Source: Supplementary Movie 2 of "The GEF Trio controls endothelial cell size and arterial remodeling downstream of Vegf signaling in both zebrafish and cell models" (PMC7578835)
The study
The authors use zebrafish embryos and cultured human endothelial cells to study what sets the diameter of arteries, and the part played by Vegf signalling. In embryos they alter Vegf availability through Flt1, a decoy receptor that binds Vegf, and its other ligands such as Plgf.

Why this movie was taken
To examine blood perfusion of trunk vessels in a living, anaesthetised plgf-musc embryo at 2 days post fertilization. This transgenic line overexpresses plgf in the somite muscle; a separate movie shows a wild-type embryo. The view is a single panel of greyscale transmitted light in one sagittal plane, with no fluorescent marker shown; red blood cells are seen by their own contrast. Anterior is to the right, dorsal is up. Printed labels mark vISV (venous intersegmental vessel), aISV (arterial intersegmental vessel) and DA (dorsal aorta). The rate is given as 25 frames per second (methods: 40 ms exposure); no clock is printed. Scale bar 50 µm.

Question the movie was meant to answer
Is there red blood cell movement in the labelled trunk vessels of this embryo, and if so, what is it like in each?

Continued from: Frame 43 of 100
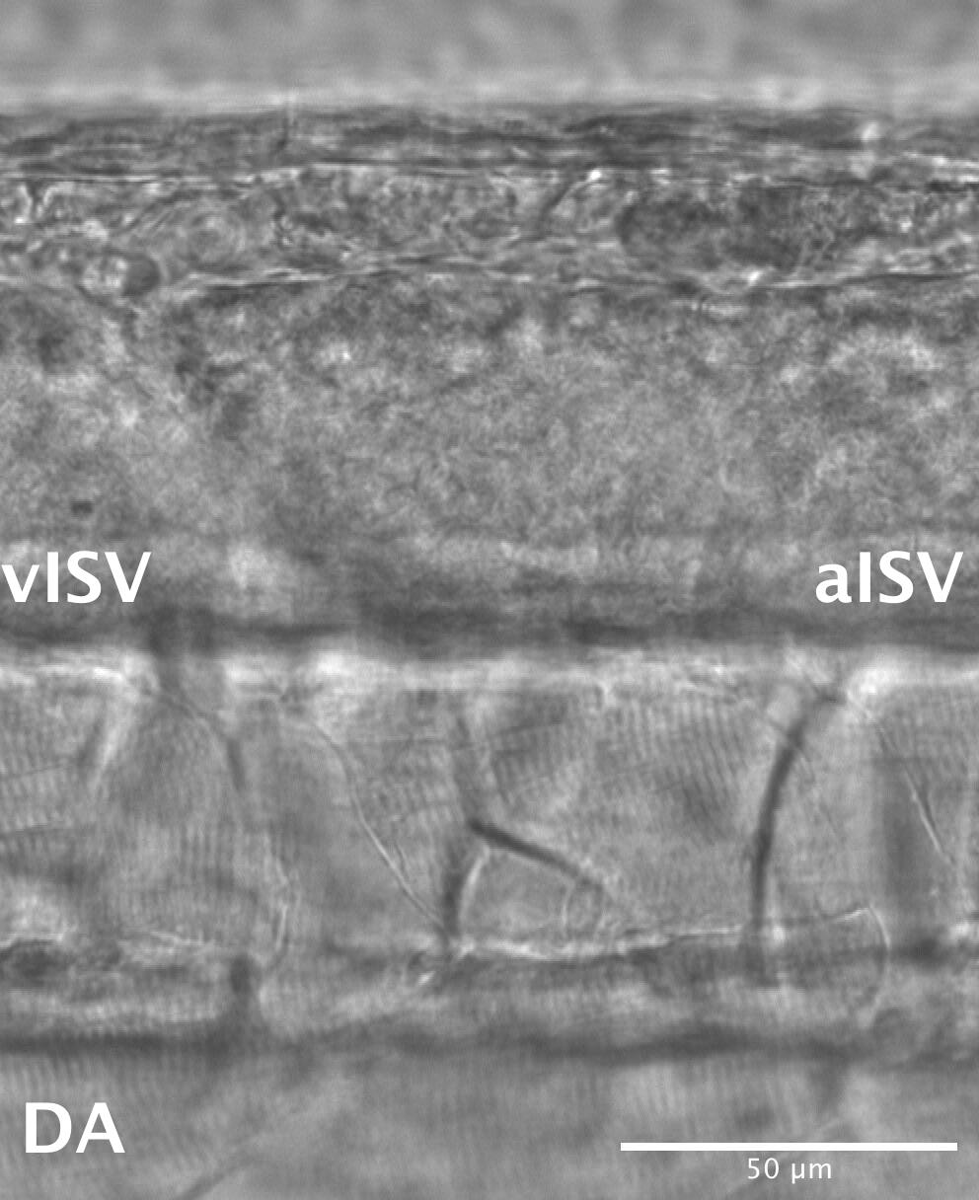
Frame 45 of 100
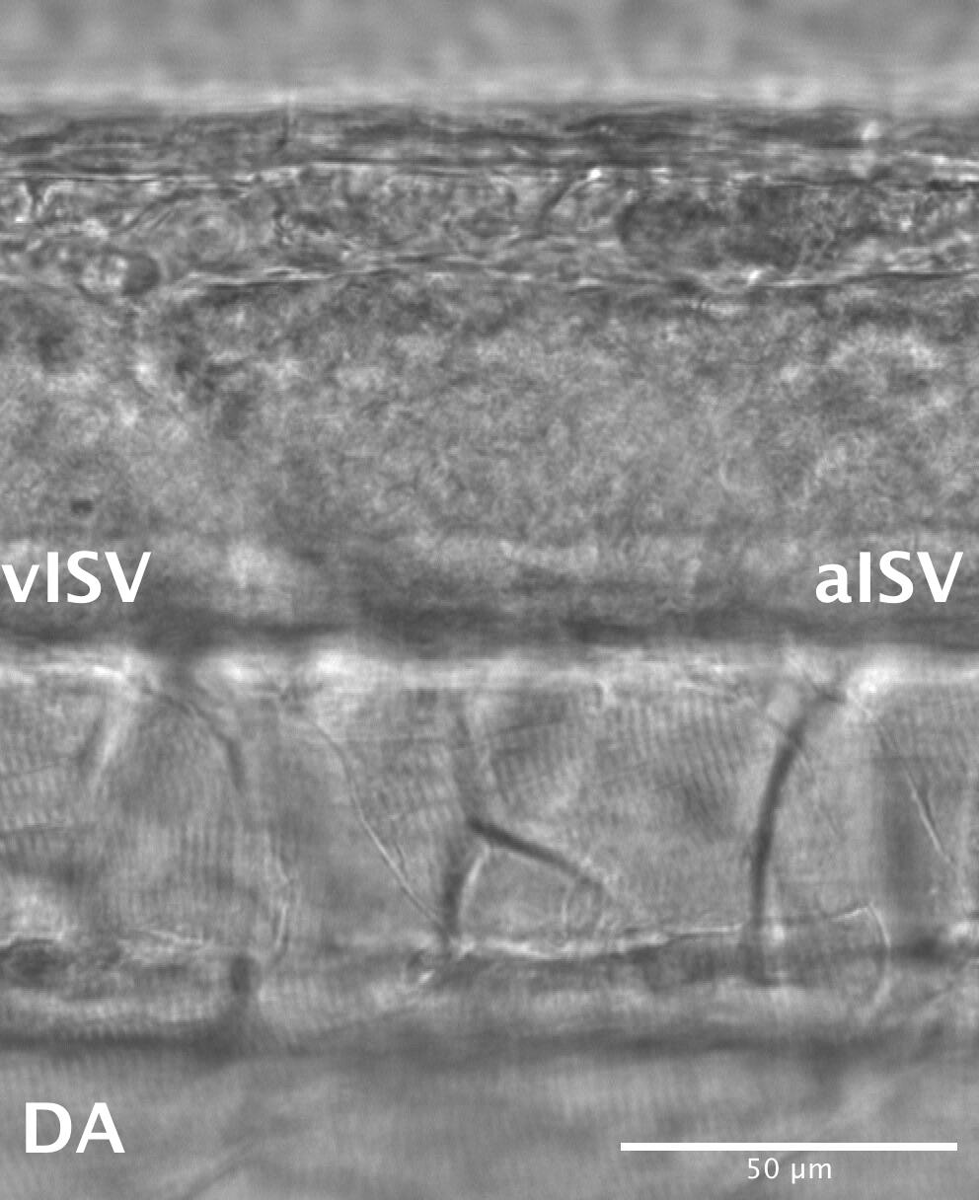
The aorta restarts and the cells in the small vessels begin to speed up with it. In the dorsal aorta the patches shift tailward at about 70 and then 150 µm/s in successive exposures, so this is the beginning of another heartbeat.

Just beneath the dorsal edge of the spinal cord, the leading cells in the procession each advance tailward by about 7–8 µm in 0.08 s (roughly 90–100 µm/s) and keep their spacing, a little faster than at the end of the pause. The last cell to leave the aISV rounds the bend behind them at about 80 µm/s. Similar speeds would be expected of cells pushed along one continuous tube by the same pressure.

A bright cell at the dorsal end of the vISV, arriving from the tail side, turns ventrally and moves about 3 µm in the last 40 ms. Where the vISV path crosses the dorsal notochord border, the broad dark column narrows and shifts ventrally as the cells there clear the crossing.

The ventral aISV shows no clear cell in this short window, so the next cells have not yet come into view there.

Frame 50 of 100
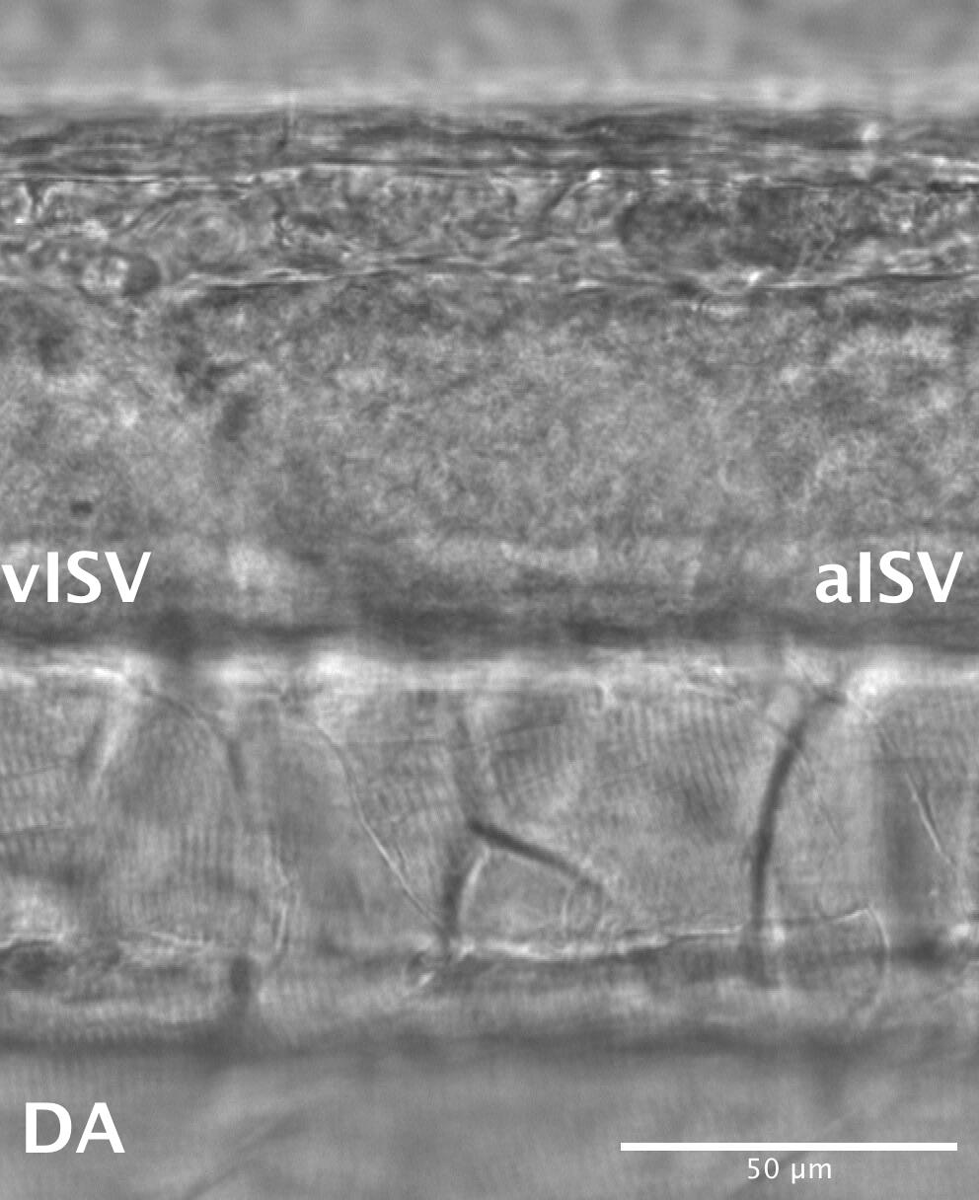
This heartbeat drives the loop to high speed, so the vISV drains in a surge rather than at an even pace. A cell entering its dorsal end from the tail side starts at about 80 µm/s and is descending beside the spinal cord at well over 200 µm/s by the end. A second cell, the leader of the dorsal procession, turns into the vein beside it, and for about 0.08 s the two run down abreast. The vein therefore receives two streams and has room for two cells side by side.

The cells already at the dorsal notochord border run on obliquely ventrally at about 170–200 µm/s, and dark contrast deepens there again at the end as the next cells arrive.

In the dorsal aorta, blood exceeds about 400 µm/s and outruns the 40 ms sampling, so the bright patch that comes and goes toward the head is not one stationary cell. The rest of the dorsal procession smears into a continuous streak as it accelerates. One faint streak climbs the aISV and reaches its dorsal half by the end.

The small ring and the larger arc near the aortic roof stay fixed throughout, so these outlines are not flowing cells.

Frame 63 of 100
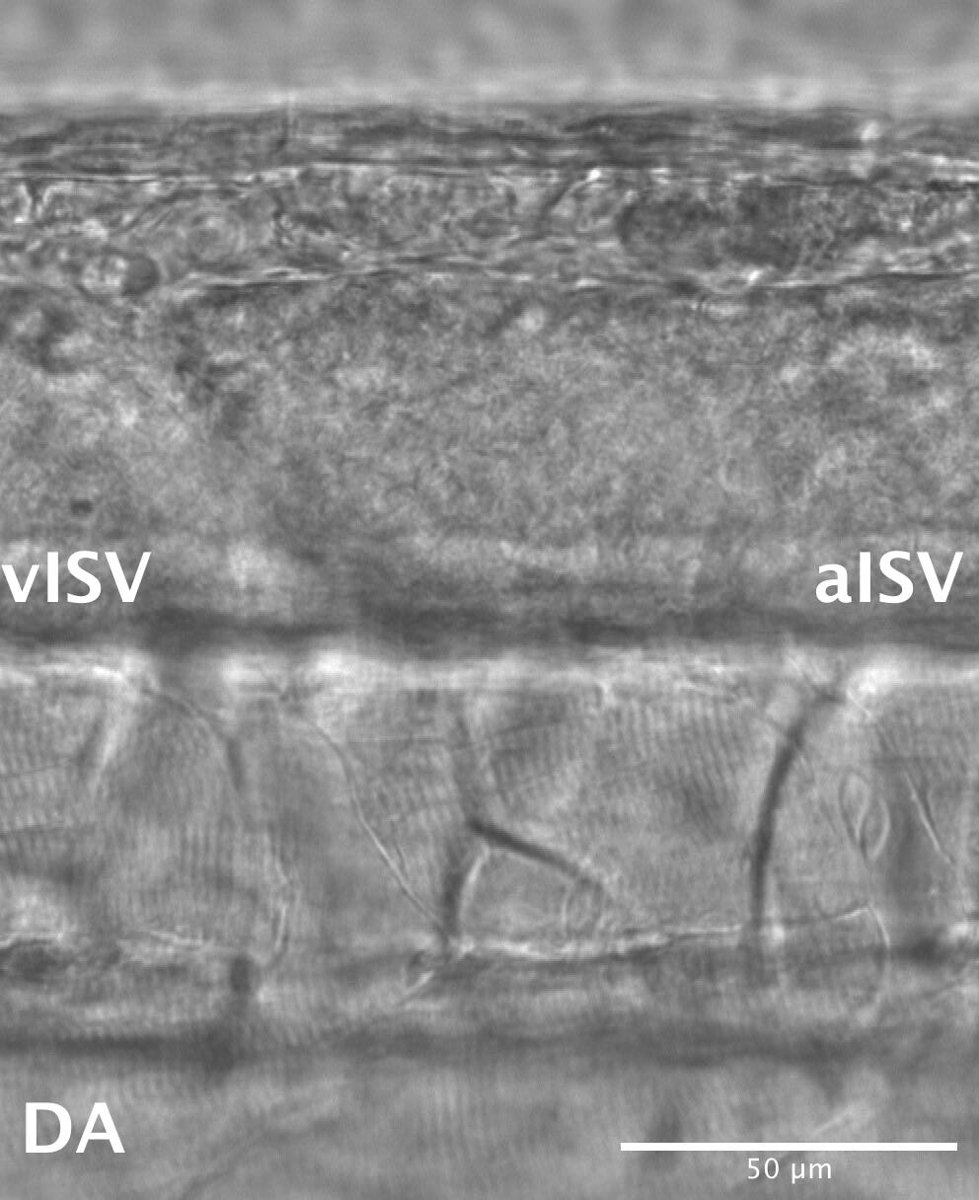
The beat subsides into a third aortic pause, and the aISV shows both of its speeds. At the start a single cell shoots through its dorsal half at 200 µm/s or more and turns into the dorsal longitudinal vessel. There the same cell slows to about 45–50 µm/s as it drifts tailward beneath the dorsal edge of the spinal cord.

Then two overlapping, lens-shaped profiles, a pair of red cells partly side by side, appear just above the aortic roof beneath the aISV label. Over the last 0.24 s they climb together by about 8 µm (near 35 µm/s), while the muscle striations and the dark strand beside them stay fixed. Two cells abreast suggest a roomy lumen in this ventral stretch.

The dorsal aorta falls from over 300 µm/s to a standstill in the last several exposures. The three pauses are spaced about 0.88 s apart, so this is the cardiac cycle.

The vISV drains throughout: one cell descends beside the spinal cord at about 260 µm/s early on, and a later one slows from about 200 to 80 µm/s before reaching the dorsal notochord border. The slow aISV pair is therefore a sample of the pause, not of the vessel's usual speed.

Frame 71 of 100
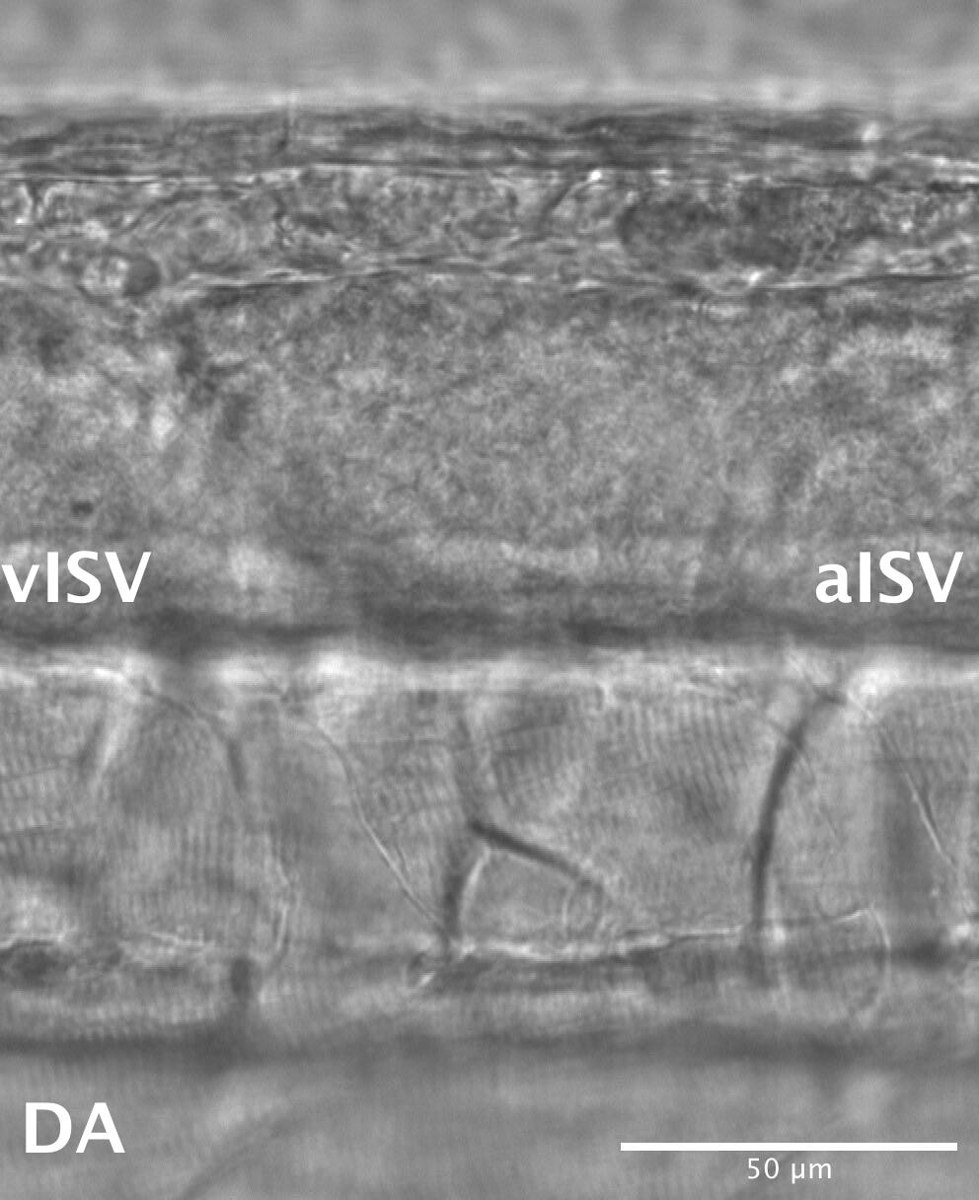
A new heartbeat ends the pause, and the aISV pair shows it best. Climbing at about 30–40 µm/s at first, the two cells accelerate past 100 µm/s, stretch out, cross the dorsal notochord border and rise through the dorsal half of the aISV at about 300 µm/s by the end. They fade in the ventral half because they are carried on dorsally. In the dorsal aorta, tailward flow rises over the same 0.16 s from near zero to more than 400 µm/s.

The cell beneath the dorsal edge of the spinal cord speeds up with them, from about 60 to about 300 µm/s, and turns down into the vISV by the end.

The bright profiles gathering at the dorsal end of the vISV are a cluster of cells from the tail side. They creep headward at about 50–60 µm/s, then run ventrally beside the spinal cord by about 9 µm in the last 0.12 s (near 80 µm/s). Their surge comes later than that of the cells arriving from the aISV side. The pulse may reach the tailward stretch later, or the stronger stream may hold it back at the junction.

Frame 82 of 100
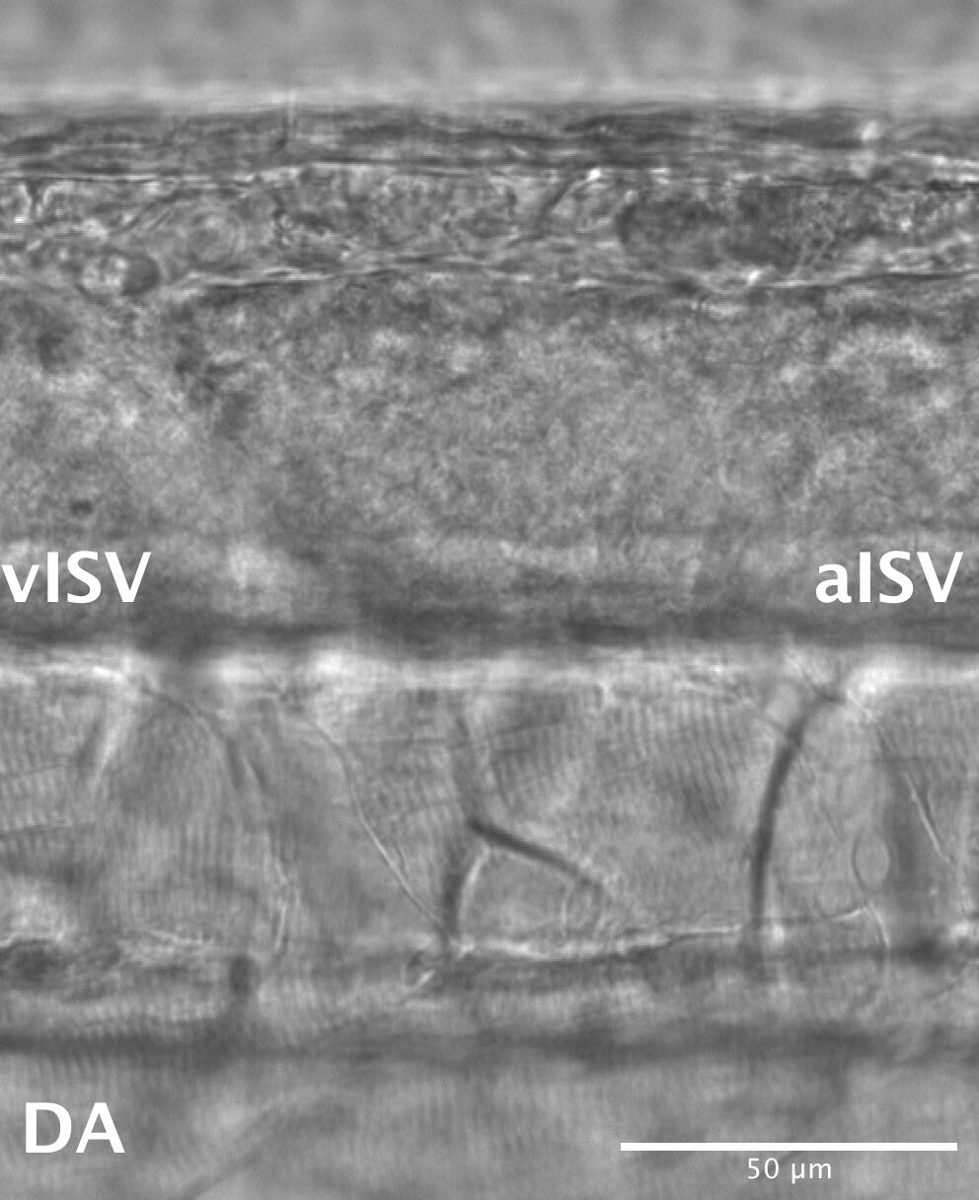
The circuit passes from surge to pause once more, with cells in every limb. The dorsal aorta runs tailward at over 300 µm/s early on and has almost stopped by the end. In the aISV, two cells pass through the dorsal half at first quickly, then at about 60 µm/s. In its ventral half a column of three or more cells enters from the aorta; the clearest, a rounded profile about 5 by 8 µm, climbs about 3–4 µm in the last 0.08 s (near 40 µm/s).

The vISV receives the cluster from the tail side together with cells from the aISV side and carries them down beside the spinal cord. A lens-shaped cell then crosses the dorsal notochord border and slides ventrally about 10 µm in 0.08 s (near 130 µm/s), following the curved edge there, so this edge borders the vein.

Comparing cells at the same phase is more informative than comparing vessels at different ones. The ventral aISV is slower than the dorsal part of the same vessel. Without a branch between them, that is what a wider ventral lumen would produce. The vISV is faster still, but it also drains a second stream, so its speed alone says little about its width.

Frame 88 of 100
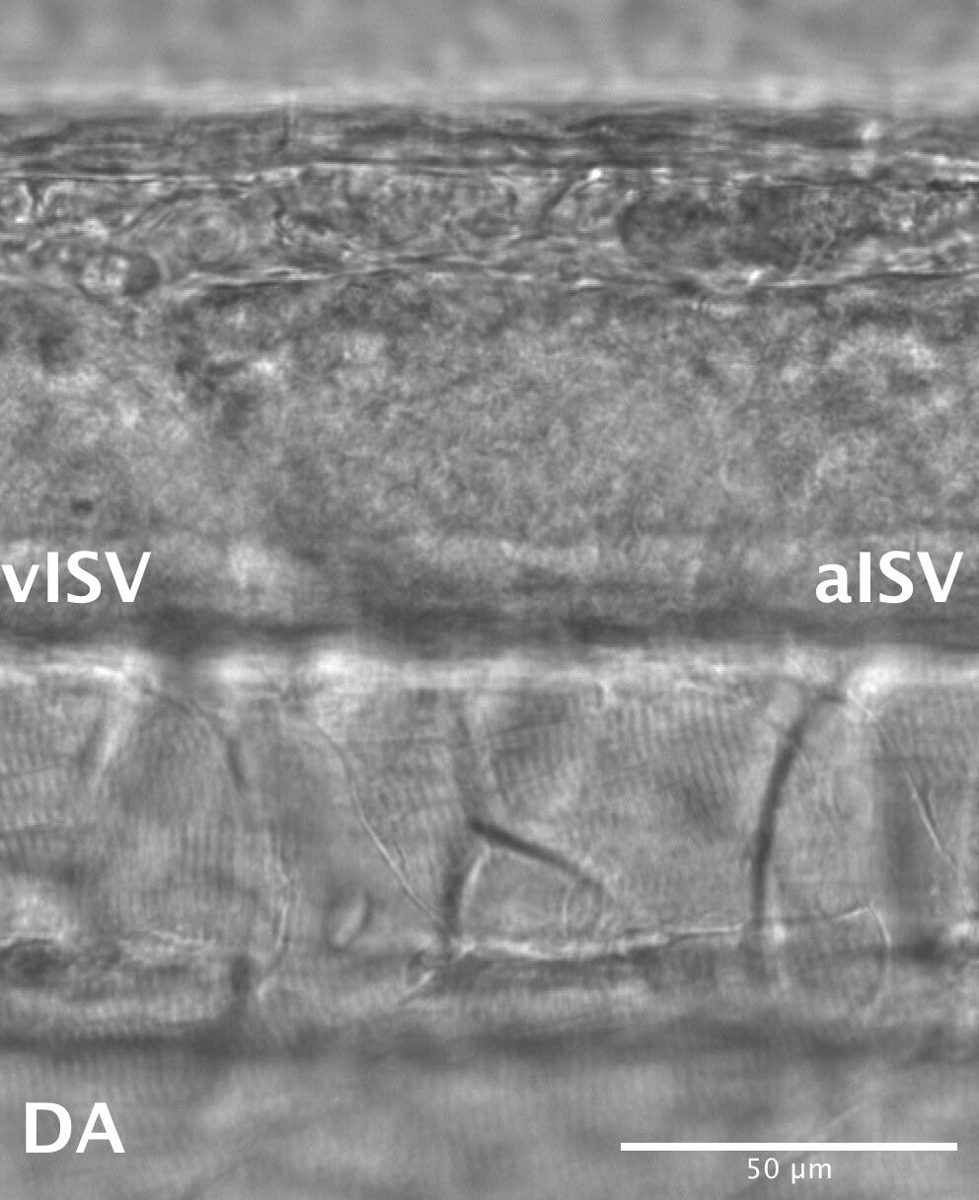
Red cells keep moving through the loop while the aorta stands still, and the lower vISV can now be followed over most of its length. The lens-shaped cell runs on ventrally between the two arched edges, turning into the slender oblique profile, and covers about 27 µm in 0.24 s (near 115 µm/s). Its unbroken track shows that these edges flank the vISV path, though not necessarily as its walls.

Ahead of it, a round dark profile near the aortic roof sinks only about 7 µm in 0.16 s. It lies on the track of the cells before it, so it is probably an earlier cell slowing at the foot of the vein, where this passes beside the aorta.

The column in the ventral aISV climbs at about 30 µm/s, losing contrast, while a cell in the dorsal half of the same vessel rises and rounds the bend at nearly 60 µm/s. The slower ventral stretch therefore recurs within one pause. Bright spots beneath the dorsal edge of the spinal cord drift tailward at about 80 µm/s, the next cells to drain.

Aortic patches stay almost fixed until about 0.12 s before the end, then move tailward again as the next beat begins.

